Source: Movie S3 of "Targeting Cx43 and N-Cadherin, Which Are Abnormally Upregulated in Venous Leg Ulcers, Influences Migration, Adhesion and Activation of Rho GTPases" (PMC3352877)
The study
The authors measure the gap junction protein Connexin43 (Cx43) and some partner proteins in human venous leg ulcers, then alter these proteins in cultured mouse 3T3 fibroblasts and test what this does to cell behaviour after a scratch wound.

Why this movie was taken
It is the transient-transfection part of the scratch tests. Three panels, labelled in the frames: pGFP (empty vector, GFP alone, control), Cx43-DN (GFP plus a dominant negative Cx43 that interferes with traffic of the cell's own Cx43 to the plasma membrane and blocks gap junction communication) and Cx43-WT (GFP plus wild-type Cx43, overexpression). The vector is bicistronic, so GFP marks transfected cells and does not show where Cx43 is; neighbours without GFP are untransfected. Frames are greyscale and seem to combine transmitted light with GFP, seen as bright cells. Confluent cultures were scratched and filmed from soon after wounding, one image every 5 min for 3 h, 40× objective. No clock or scale bar.

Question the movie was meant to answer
Does changing Cx43 affect how fibroblasts at a scratch edge move and what shape they take?

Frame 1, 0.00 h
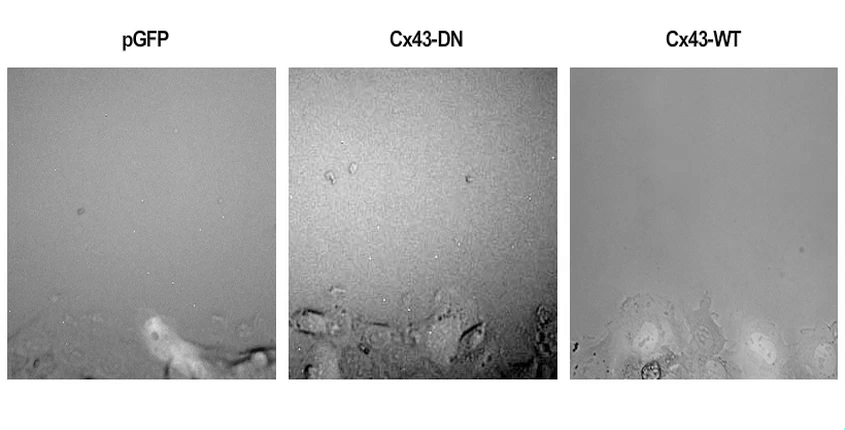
These 3T3 fibroblasts have just lost their neighbours on one side, and the edge cells face bare substrate with little evident advance yet. In a confluent sheet, contact restrains fibroblasts. A scratch releases that restraint, and edge cells normally polarise: Rac- and Arp2/3-driven actin pushes out a lamellipodium, new adhesions grip the substrate, and myosin pulls the rear along. Cx43 could affect this in two ways: its channels pass ions and small molecules between neighbours, and its cytoplasmic tail binds junctional and cytoskeletal partners. The dominant negative interferes with Cx43 delivery and coupling, while the wild type adds more, so the comparison tests whether Cx43 restrains movement, though this movie alone cannot separate channel from scaffold effects.

The wound is essentially cell-free in all three cultures. The GFP-positive control cell is already elongated toward the gap. Two Cx43-WT cells are clearly GFP-positive, broad and flattened, with thin irregular margins reaching the open substrate; a third, at the side of the field, is fainter but probably also positive. In Cx43-DN, the edge cells are spread or rounded. One large edge cell is brighter than most of its neighbours, but so is a rounded cell behind the edge, so thickness could explain this as well as GFP. These starting shapes may reflect scratch damage or local crowding as much as Cx43, so each cell's later movement must be judged against its own start.

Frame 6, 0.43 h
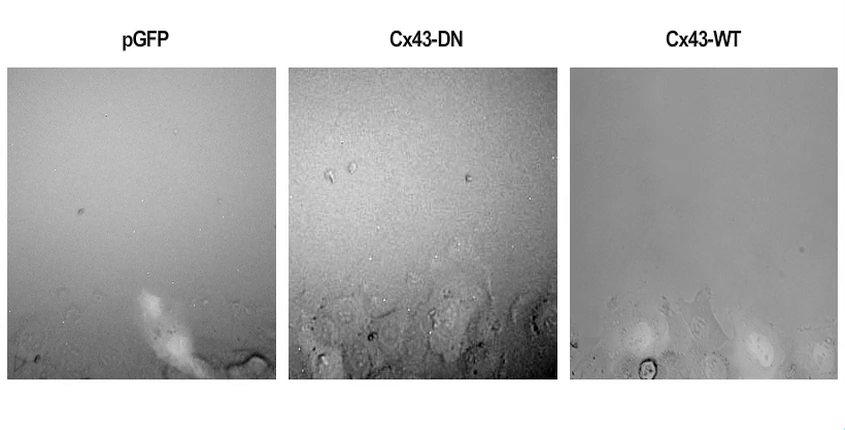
The edge cells are now polarising into the wound, and the protrusions appear within about 10 minutes, fast enough for actin remodelling without new gene expression. The GFP-positive control cell first spreads a thin, faint fan past its body (clearest from 0.17 to 0.34 h). By 0.43 h the front is narrower and much brighter. Soluble GFP roughly reports thickness, so the fan has probably lifted and folded back into a thicker ruffle as its sides withdrew, although cytoplasm flowing forward could also brighten it.

In Cx43-DN, a large edge cell pushes out the broadest sheet. Its bright, shifting margins suggest ruffling, where lamellipodium lifts before adhesions hold it. Rounded neighbours look flatter by 0.34 h, through respreading or partly a focus change. Its transfection status remains uncertain, so this cannot yet be credited to lost Cx43 function.

In Cx43-WT, protrusion is not blocked. The left GFP-positive cell keeps its nucleus in place but replaces its crumpled margin with a thin, pointed lamella that reaches about a third of a nuclear diameter further by 0.34 h. The dim, probably untransfected cell beside it only broadens its tip slightly while its nucleus edges forward. Excess Cx43 therefore does not visibly stop these cells making lamellae.

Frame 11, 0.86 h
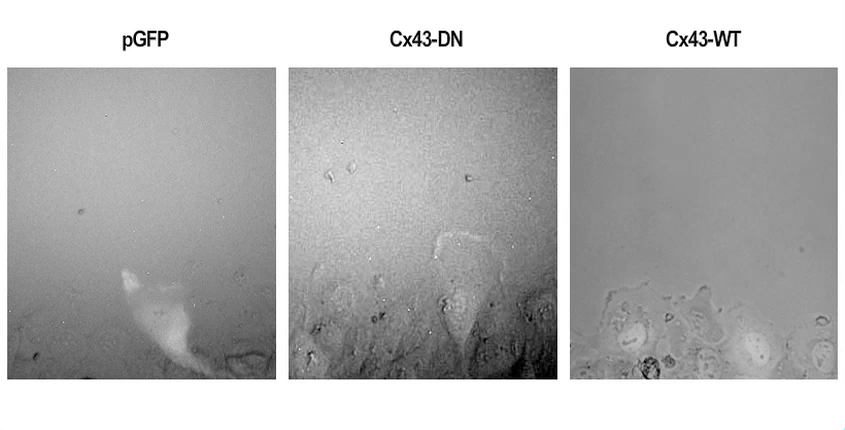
The edge cells now differ in whether their protrusions last. In the control, the GFP-positive cell cycles: its front gathers into a tip, draws back into a compact, very bright knob at 0.69 h, then spreads again as a transverse ridge and pushes a tip forward by 0.86 h. The knob is probably lamella folding up and retracting under myosin pull where adhesions failed. Despite this, the tip ends further into the wound than at 0.43 h and the thick body follows by about a third of a nuclear diameter, so the cycles are not futile. The tail remains stretched behind it.

In Cx43-DN, the large cell keeps its sheet and extends it behind a persistent ruffling margin, while its rear tapers to a point. Its nucleus creeps forward by only a fraction of its own diameter, so a stable front and tapered rear precede any large translocation. Its transfection remains uncertain.

In Cx43-WT, the left GFP-positive cell keeps the thin lamella it made earlier and its ruffles fill in along it, while its nucleus hardly moves. The dim neighbour's tip stalls and the other GFP-positive cell stays put. The sharper margins at 0.86 h appear suddenly across the panel and are probably refocusing.

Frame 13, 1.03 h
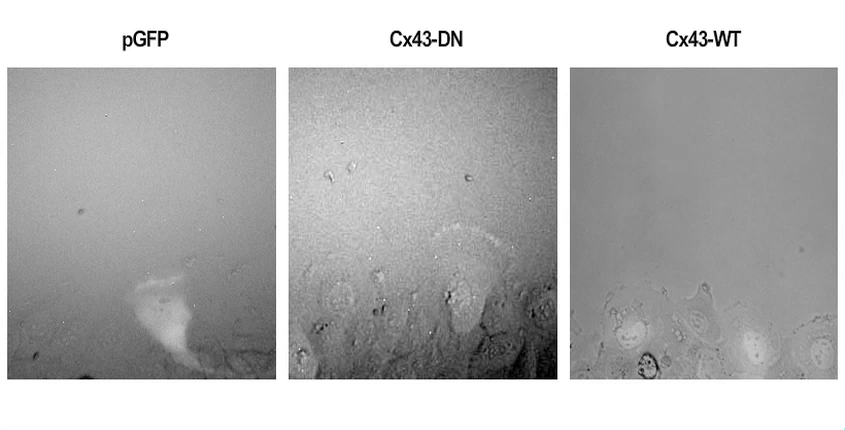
The edge cells keep protruding, but so far only the large Cx43-DN cell is turning protrusion into a coordinated step. Its front bows into a wide, beaded arc slightly further into the wound, while its tapered tail shortens progressively and ends as a rounded rear. Rear adhesions have probably released under myosin tension, and the nucleus edges forward slightly. Its transfection is still unproven.

The control cell runs another cycle without net gain at its front: tip and ridge fold back into a bright knob at 0.94 h, then by 1.03 h a thin lamella with a transverse ridge has respread. The previous knob was at 0.69 h, so collapse recurs after about 15 min, suggesting that new adhesions repeatedly fail against contraction. The thick body still creeps slightly forward on its attached, thinning tail.

In Cx43-WT, both clearly GFP-positive cells stay broad with irregular margins and nearly in place. The dim neighbour's tip is pointed with concave sides, so its sides have withdrawn while the tip probably remains attached. Poor advance here is therefore not confined to the brightly GFP-positive cells.

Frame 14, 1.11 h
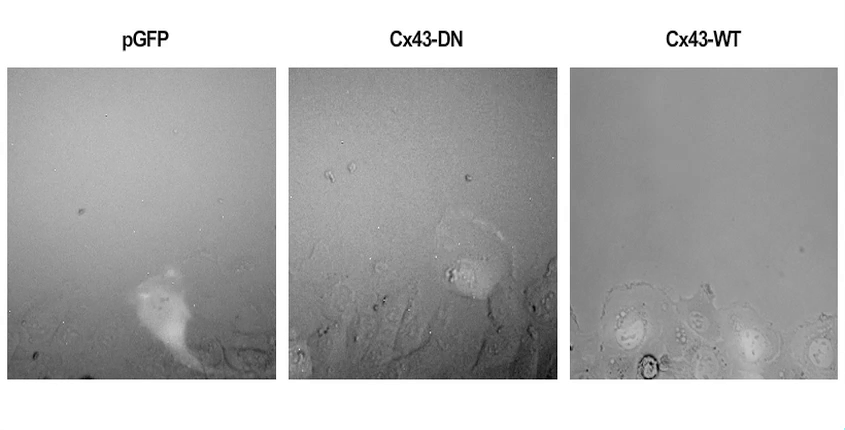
The large Cx43-DN cell now completes its step: the rear lets go and the body snaps forward, fitting release of tension stored while the front held. The nucleus had crept about one of its own diameters over the whole first hour; in about five minutes it and its adjacent granules now jump most of another diameter, while debris on the substrate stays put and neighbouring cells shift much less. The blunt rear moves furthest and the lamella edge gains less, so the cell shortens and its body rounds up. Such a rear-led jump probably means adhesions failed together under myosin pull, while front adhesions carried the load. The body now stands out brighter than its neighbours, but the image contrast changes in the same frame and thickening could add to it, so transfection remains uncertain.

The control cell's ridge partly folds back into bright tips while its tail holds, so its cycle repeats about 10 minutes after the last collapse.

In Cx43-WT, the left GFP-positive cell shows a rounder, more continuous margin, but both GFP-positive cells move their nuclei very little. The dim neighbour remains pointed.

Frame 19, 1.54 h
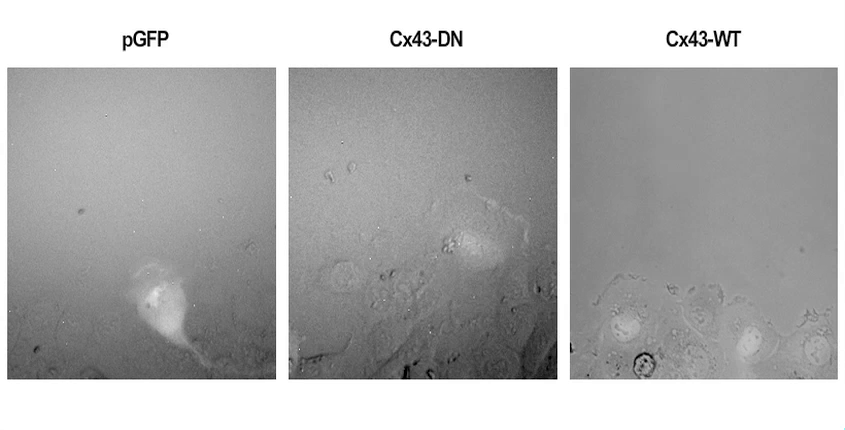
The large Cx43-DN cell takes a second, smaller step, which makes the earlier jump look like part of a cycle. Its rear first re-tapers (1.20 to 1.29 h) while the body only creeps and the lamella keeps its ruffling arc. The rear then releases between 1.37 and 1.46 h, and the body with its perinuclear granules surges toward the wound, about 20 min after the first snap. The front gains less ground than the body but stays attached, so contraction becomes forward movement. The body's diffuse glow persists as it re-spreads and compacts, making GFP, and therefore transfection, more likely. It does not move alone: followers advance about two thirds to one nuclear diameter in the same interval, close to the leader's own gain.

The control cell still cycles through ridge, fan and fold, ending with a bright spot behind a new faint fan. Its front gains nothing, but the thick body moves up behind it by nearly half a nuclear diameter and the tail is drawn out thin. Contraction is therefore moving the body while part of the tail still holds.

In Cx43-WT, the left GFP-positive cell's ruffled margin gains slightly and the dim neighbour's tip broadens, while the nuclei creep by about a third of a diameter or less: these cells protrude more than they translocate.

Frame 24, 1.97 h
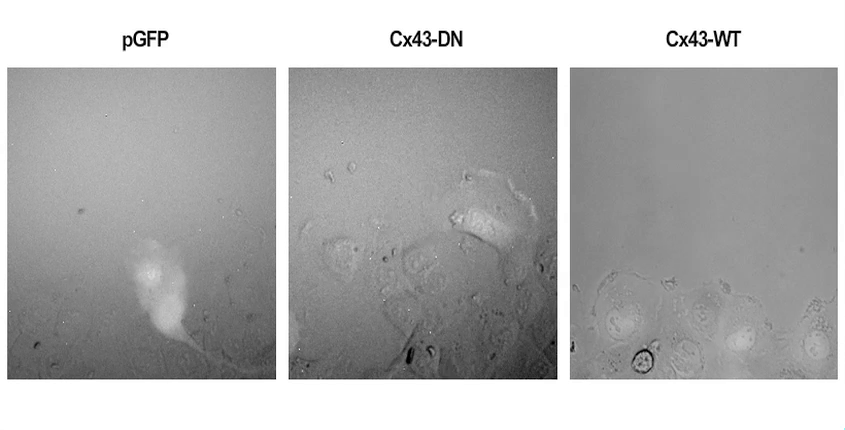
The large Cx43-DN cell takes a third step, about 25 min after the second, so its cycle of slow creep and sudden release looks sustained. Its front keeps ruffling and gains ground while the body creeps. Between 1.80 and 1.89 h the rear pulls in abruptly and the body compacts into a bar lying across the direction of travel, with a sharp, broad rear edge. This time no tapered tail precedes the release, so adhesions probably failed along a wide rear. Thickening explains some of the brighter body, though its crisper edge may be partly focus. Cells behind move up into the space it left at nearly the same pace.

The control cell folds its front again at 1.63 h, but then its front moves out by nearly one nuclear diameter and thick cytoplasm fills the forward region, ending a pause in frontal advance. The body continues to follow more slowly on its thin tail, so the cell elongates as it moves.

In Cx43-WT, the left GFP-positive cell's margin folds back, then reopens as a smoother, wider fan. The nuclei again shift by about a third of a diameter or less, without a discrete step.

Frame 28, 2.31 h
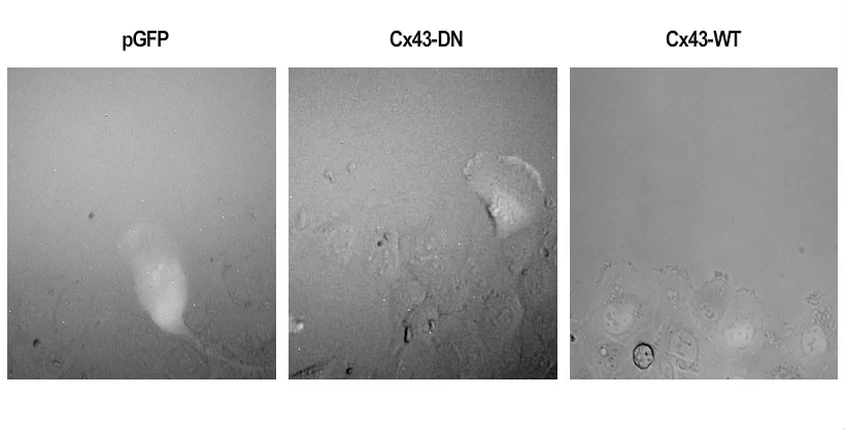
The large Cx43-DN cell shows that its stepping includes reshaping and withdrawing its flank. From 2.06 to 2.14 h the body re-spreads and its sharp rear edge softens. By 2.23 h one flank has pulled in to a taut concave edge, leaving a short tail, and by 2.31 h that tail has shortened into the body. Side adhesions probably gave way under myosin tension while the ruffling front held and gained a little ground, making the cell a compact fan. No lamella is seen bridging it to its followers, so its movement may no longer depend on direct coupling, though very thin contacts could be missed. The followers keep advancing at a similar pace without it.

The control cell's bright knob disperses by 2.14 h and a thin lamella extends without another collapse, perhaps because its adhesions now hold. The thick body slides up slightly behind it while the tail thins, so the tail slows the rear without stopping the cell. A particle that had stayed fixed on open substrate begins to shift beside it from 2.14 h, probably because an untransfected neighbour's thin lamella has reached it.

In Cx43-WT, the left GFP-positive cell's smooth fan narrows and turns irregular again, while a ruffled protrusion fills the space beside it. Nuclei shift only slightly, so protrusion still yields little advance.

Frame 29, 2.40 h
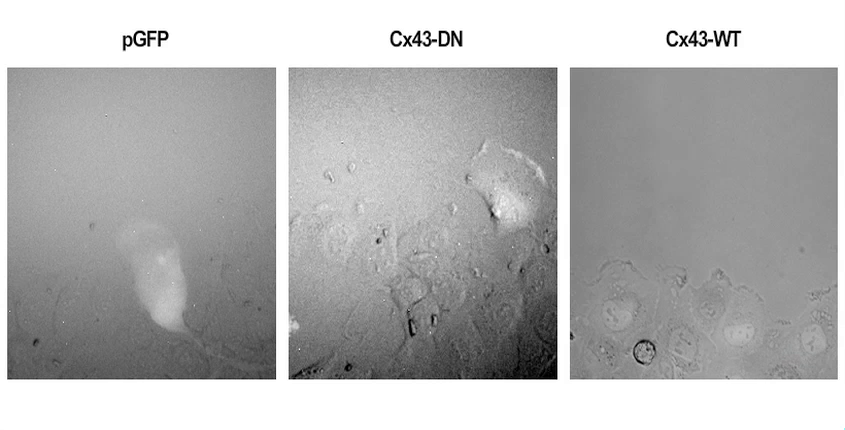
The large Cx43-DN cell is back in the protrusive part of its cycle: its front gains ground while the nucleus and bright body stay almost where they were. The rounded fan becomes angular as the ruffled margin pushes forward into a corner. On one side the lamella margin stops at a speck of debris that lay on the substrate before the cell arrived, and a taut, concave edge runs from there to the body, where cortical tension probably straightens the membrane. Protrusion thus lengthens the cell again and may load it for another release. Small ruffle-like structures now appear along the followers' front, but the whole panel has become sharper, so how much of that front is new is uncertain.

The control cell's thin lamella persists as a rounded lobe; a bright spot returns behind it, perhaps a fold starting, while the tail holds. The particle beside it is carried further back toward the cells, against their direction of advance, as rearward actin flow in a neighbour's lamella could do.

In Cx43-WT, the GFP-positive cells' margins become smoother arcs and nearby ruffles gather into knobs. Their nuclei barely move in these five minutes, so remodelling yields no clear advance.

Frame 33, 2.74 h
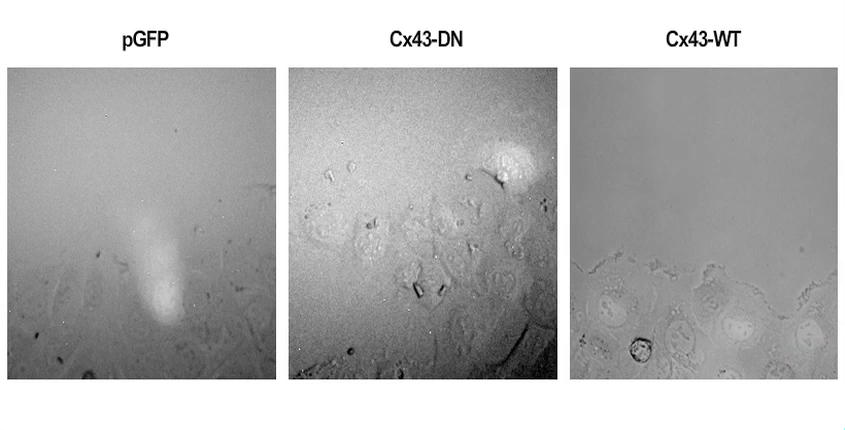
The large Cx43-DN cell surges again and stands well ahead of its followers. Until 2.57 h the body creeps behind its angular front; by 2.66 h it has moved most of a nuclear diameter as the ruffled margin breaks up and its side folds. Part of this surge may be a longer pause in filming, because followers shift about twice their usual distance between the same two frames and the control is refocused there. By 2.74 h the body is rounder and its thin lamella hard to see, through collapse or defocus. The followers advance throughout: one carries two refractile rods toward the wound and loses its trailing process by 2.66 h, while substrate debris stays put. Motility here is not unique to the bright cell.

The control cell's front moves out by about one nuclear diameter while its rear follows only slightly, so it lengthens. Its tail disappears from view at 2.66 h, but the focus shifts in the same frame, so release is unproven. The particle carried back beside it comes to rest among the untransfected cells.

In Cx43-WT, the ruffled margins now form a nearly continuous front and gain slightly, while the nuclei shift little: the cells spread together more than they translocate.

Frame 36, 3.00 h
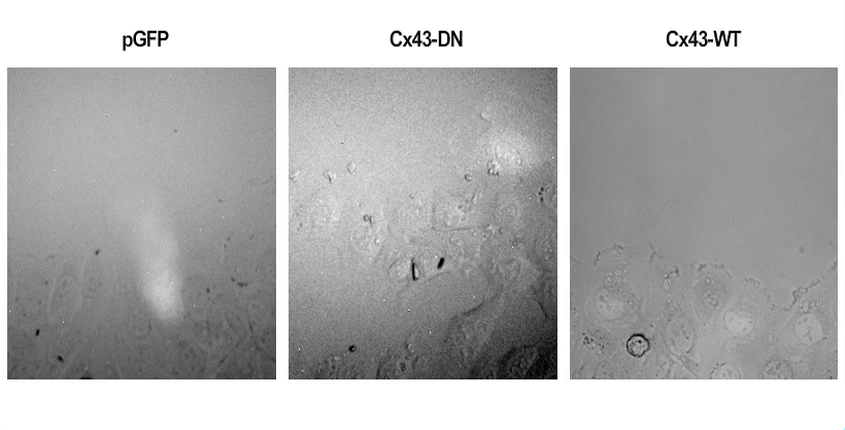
The large Cx43-DN cell shows its front again after its last surge. A ruffle stands well ahead of the bright body at 2.91 h and a rounded one at 3.00 h, while the dark side process is drawn in and disappears. The distance suggests that a thin lamella persisted or was quickly rebuilt. The body becomes more diffuse, probably by respreading and partly by defocus, and gains a little ground past fixed debris. Behind it, the rod-bearing follower (possibly two adjoining cells) pulls its pointed rear into a taut edge and moves toward the wound, its rods shifting and turning.

The control cell lengthens slightly. Its rear stays almost in place, so the tail's disappearance freed no sudden forward movement.

In Cx43-WT, the nearly continuous front breaks up again: ruffles beside the left GFP-positive cell collapse into thin processes, while nuclei shift only slightly.

Over three hours, these cells fit Cx43 restraining translocation rather than protrusion itself: the Cx43-DN leader's body gains about six nuclear diameters, the control's about two and the Cx43-WT nuclei about one to one and a half. With so few cells, and Cx43-DN followers of unknown transfection outpacing the control, the movie cannot prove it.

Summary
Fibroblasts at a wound edge move when actin pushes out a lamellipodium, adhesions hold it, and myosin then pulls the body forward and frees the rear. All three cultures protruded, with edge cells polarising by 0.43 h, but the later stages differed. The control GFP cell's front repeatedly folded back (0.69, 0.94 h, and again near 1.63 h), yet its body advanced gradually throughout, about two nuclear diameters, and lengthened as its front moved further; its thin tail was visible until about 2.6 h. The large Cx43-DN cell, probably transfected, held a ruffling front and combined slow creep with rear-led jumps (about 1.11, 1.46 and 1.89 h, and a surge by 2.66 h that a filming pause may exaggerate). It ended about six nuclear diameters ahead of its start, and followers gained three to four. The Cx43-WT cells kept remodelling broad, ruffled margins, while their nuclei moved steadily but slowly, about one to one and a half nuclear diameters toward the wound together with their neighbours. Cx43 channels or its tail's cytoskeletal partners could influence these steps; neither was observed.

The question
Partly. From 0.00 to 3.00 h, the leading Cx43-DN cell advances furthest, the control cell less, and the Cx43-WT cells least, although in the first hour the Cx43-DN and control bodies gain about the same. Shape differs too: at 2.40 h the Cx43-DN cell is a compact fan with a ruffled front and no visible bridge to followers, the control is elongated and tailed, and the Cx43-WT cells are broad, flat and still beside neighbours. This fits Cx43 restraining translocation more than protrusion, and the study's companion recordings show faster edges after Cx43 knockdown. It is not proof: each panel has one to three informative cells, Cx43-DN transfection is inferred from brightness, starting shapes differed, and followers of unknown transfection outpaced the control. Other fibroblast work disagrees: Cx43-knockout embryonic fibroblasts closed scratches more slowly, and in 3T3 cells Cx43 lacking its tubulin-binding region slowed closure compared with GFP or full-length Cx43 [PMC3194834]. Channel and scaffold roles cannot be separated here.

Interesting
1. The Cx43-DN cell's first three rear-led jumps come 20 to 25 min apart, with slow creep between them, suggesting tension builds until rear adhesions fail, whereas the control's body moves smoothly. A link to Cx43 is a guess. Traction-force imaging with labelled paxillin, with and without myosin inhibition, in many GFP-scored cells would test it.

2. Followers without clear GFP also advance three to four nuclear diameters in Cx43-DN, while the dim Cx43-WT neighbour advances about one. Altered cells might influence untransfected neighbours through coupling or pulling, but density or scratch differences are as likely. Confidence is low. Mosaic cultures with a nuclear transfection marker, matched density and dye-transfer assays would distinguish these.

3. Cx43-WT nuclei shift together, and a dark, rounded cell among them shifts similarly (0.00 to 3.00 h). The sheet may be cohesive and carry this cell along. Confidence in the shared shift is high, since debris ahead stays put; cohesion is a guess. Nuclear tracking, N-cadherin staining, and channel-dead or tail-truncated Cx43 would test it.

